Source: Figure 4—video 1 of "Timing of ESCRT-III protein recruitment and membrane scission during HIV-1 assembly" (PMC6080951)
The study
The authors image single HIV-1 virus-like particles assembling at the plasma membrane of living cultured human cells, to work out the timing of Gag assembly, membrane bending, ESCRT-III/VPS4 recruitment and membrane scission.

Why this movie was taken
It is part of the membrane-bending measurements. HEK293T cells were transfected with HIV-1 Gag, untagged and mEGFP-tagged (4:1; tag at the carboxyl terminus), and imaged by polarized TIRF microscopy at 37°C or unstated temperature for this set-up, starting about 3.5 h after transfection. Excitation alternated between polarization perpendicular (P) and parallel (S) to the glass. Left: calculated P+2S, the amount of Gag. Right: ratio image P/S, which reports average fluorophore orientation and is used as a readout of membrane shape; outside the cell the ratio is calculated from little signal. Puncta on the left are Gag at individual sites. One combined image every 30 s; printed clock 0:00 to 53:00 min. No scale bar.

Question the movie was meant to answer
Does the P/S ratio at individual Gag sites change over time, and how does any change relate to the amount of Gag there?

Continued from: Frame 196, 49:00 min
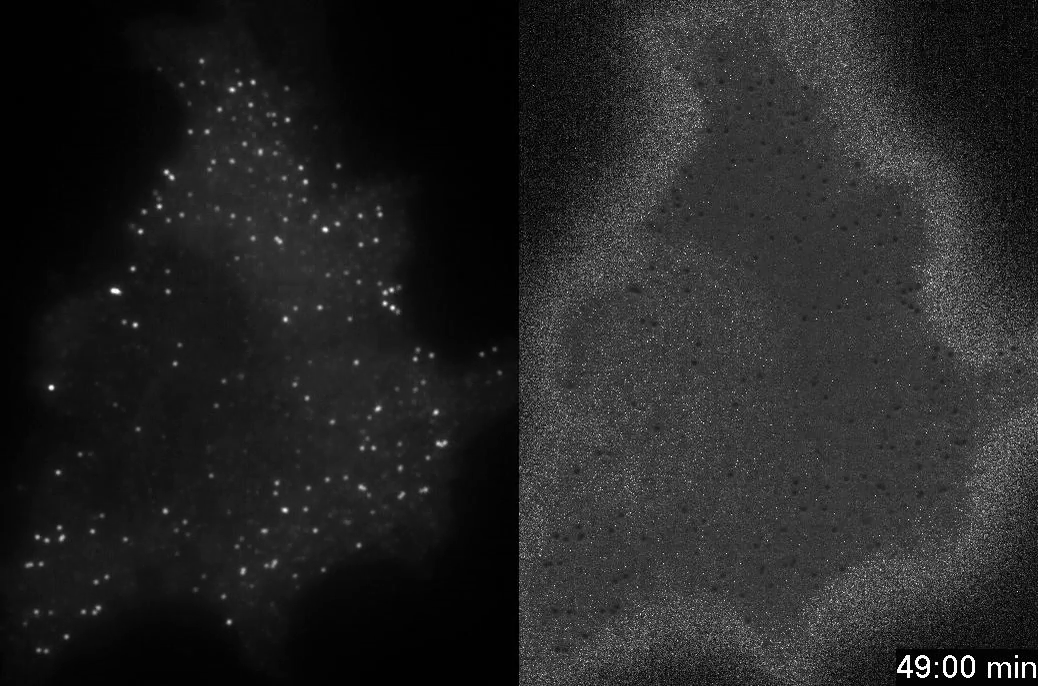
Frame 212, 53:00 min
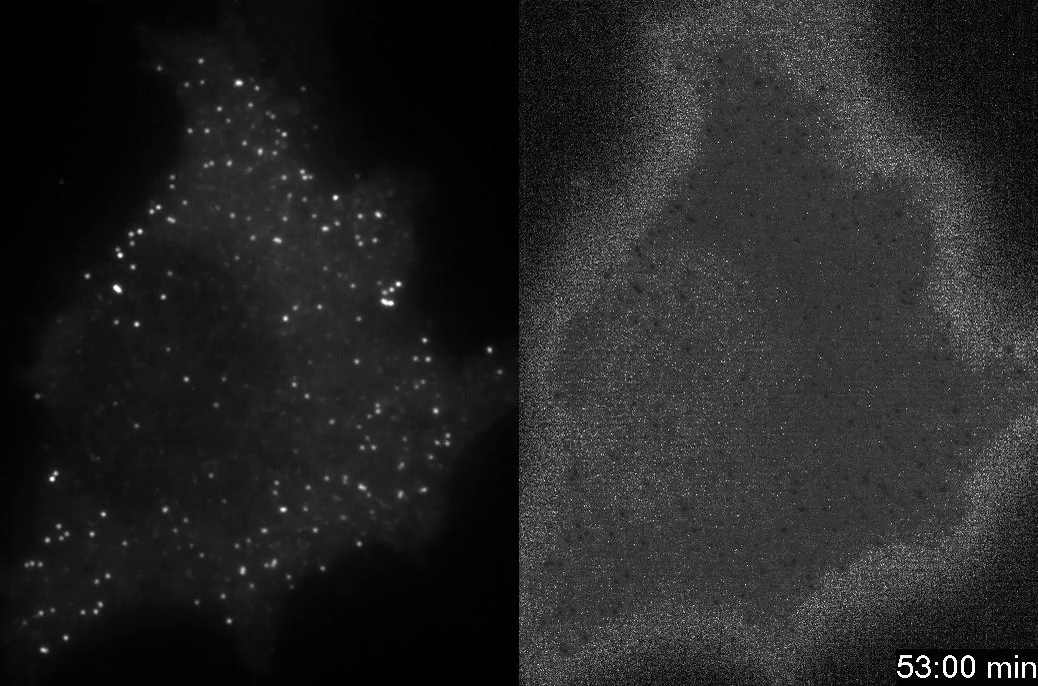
Gag assembly stays near its plateau to the end: most sites in the upper extension, lower-right lobe and lower-left extension persist with little change in Gag, and no new cohort appears. Puncta at the right-hand notch crowd together again and brighten from about 51:00, while others string along the upper-left edge. Lateral gathering explains both better than renewed recruitment. The bright punctum on the left edge drifts slightly, then loses about two thirds of its signal between 52:30 and 53:00. It was about twice as bright as many sites, so it may have been a cluster from which a particle left, or it may have lifted from the glass; neither shows scission. The bright pair lower on that side formed separately, from two puncta that drew together by 52:00.

Low-ratio spots turn into shadowed pairs across the whole cell at 51:00, then fade, so P and S images were probably briefly offset or defocused. The sharpening at 49:00 was likewise not lasting.

Overall, reoriented, probably curved Gag appears while lattices accumulate Gag and then persists. In sites followed from their faint start, P/S falls in step with Gag, with no visible lag, though P/S cannot exclude a flat lattice that orients its tag in the same way.

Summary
HIV-1 Gag gathers on the inner plasma membrane and, from other work, polymerizes into a curved lattice that wraps membrane into a bud before ESCRT-dependent scission. Here P+2S reports Gag amount and P/S its average orientation. At 0:00 Gag is mostly diffuse, with a few bright sites. Faint sites accumulate from the first minute, and by 10:30 a subset has brightened. New sites keep joining, including a left-side cluster at about 12:00 to 13:30, and by 22:00 about 100 bright lattices occupy the basal membrane. Assembly is staggered: individual sites take about 9 min (4 to 17.5) to go from 10 to 90% of their Gag, matching 8 to 9 min for 90% completion in other work (PMC2766258), but start at different times. Low-P/S spots multiply as Gag accumulates, probably marking curved membrane, and persist. From about 28:00 to 35:00 recruitment slows to a near-plateau; bright sites rise only about a fifth more by 53:00, including a lattice that starts near 35:00. Later changes come largely from cell-edge remodelling, which carries and crowds sites. Scission cannot be identified, because ESCRTs are unlabelled and released particles may stay in place; the late starter's sudden move at 42:30 to 44:00 is only a candidate release.

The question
Yes: P/S falls at individual sites, in step with Gag. In 22 sites followed from a faint start, P/S is about 10% below the surroundings within the first minute of detection, about 19% below with some 40% of the Gag present, and about 26% below once Gag levels off, then stays flat for at least 15 min. Two clear cases are the lower-central site (8:00 to 10:00) and the late starter right of centre (35:00 to 37:00). Much of the deepening is dilution: faint Gag is averaged with diffuse Gag around it. When that is allowed for, a site's own P/S is close to 0.6 of the surroundings from its earliest readable stage to its plateau. Reorientation therefore accompanies Gag from early on, with no delayed phase in the average; short lags, or a minority of sites that bend late, remain possible. Orientation is not shape. With a dye lying in the membrane, bending raises P/S (PMC5789089); a fall fits bending only if the mEGFP dipole stands fairly upright on flat membrane. A flat lattice that holds its tag differently from diffuse Gag could also lower P/S. Calibration on flat membrane and on released particles, or matched electron microscopy, would decide.

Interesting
1. Lattices start minutes apart on one membrane. Diffuse Gag near the glass stays almost level overall while sites multiply, so a rising cell-wide threshold is not supported; local differences in Gag or limiting RNA could set the starts. Staggering is fairly certain; its cause is not. Tracking start times against local diffuse Gag, with labelled genomic RNA and varied expression, would test this.

2. Mature-looking sites gather at retracting or concave edges, notably the right-hand notch (42:00, 53:00) and upper-left edge (53:00). Cortical actin flow may sweep buds along, or released particles may be trapped there. Gathering is fairly certain; the mechanism is a guess. Imaging labelled actin, acutely inhibiting actin or myosin, and using a pH-based scission assay would separate these.

3. The left-central basal membrane stays poorer in bright sites and has only about 60% of the diffuse Gag of the right side (22:00 to 53:00). The poor area becomes a smooth oval, so the nucleus probably lies above it and displaces Gag-bearing cytosol; the membrane may also sit farther from the glass, or recruit less Gag. The difference is clear, its cause a guess. A nuclear stain and a membrane marker in TIRF, three-dimensional Gag imaging and a PI(4,5)P2 sensor would distinguish them.

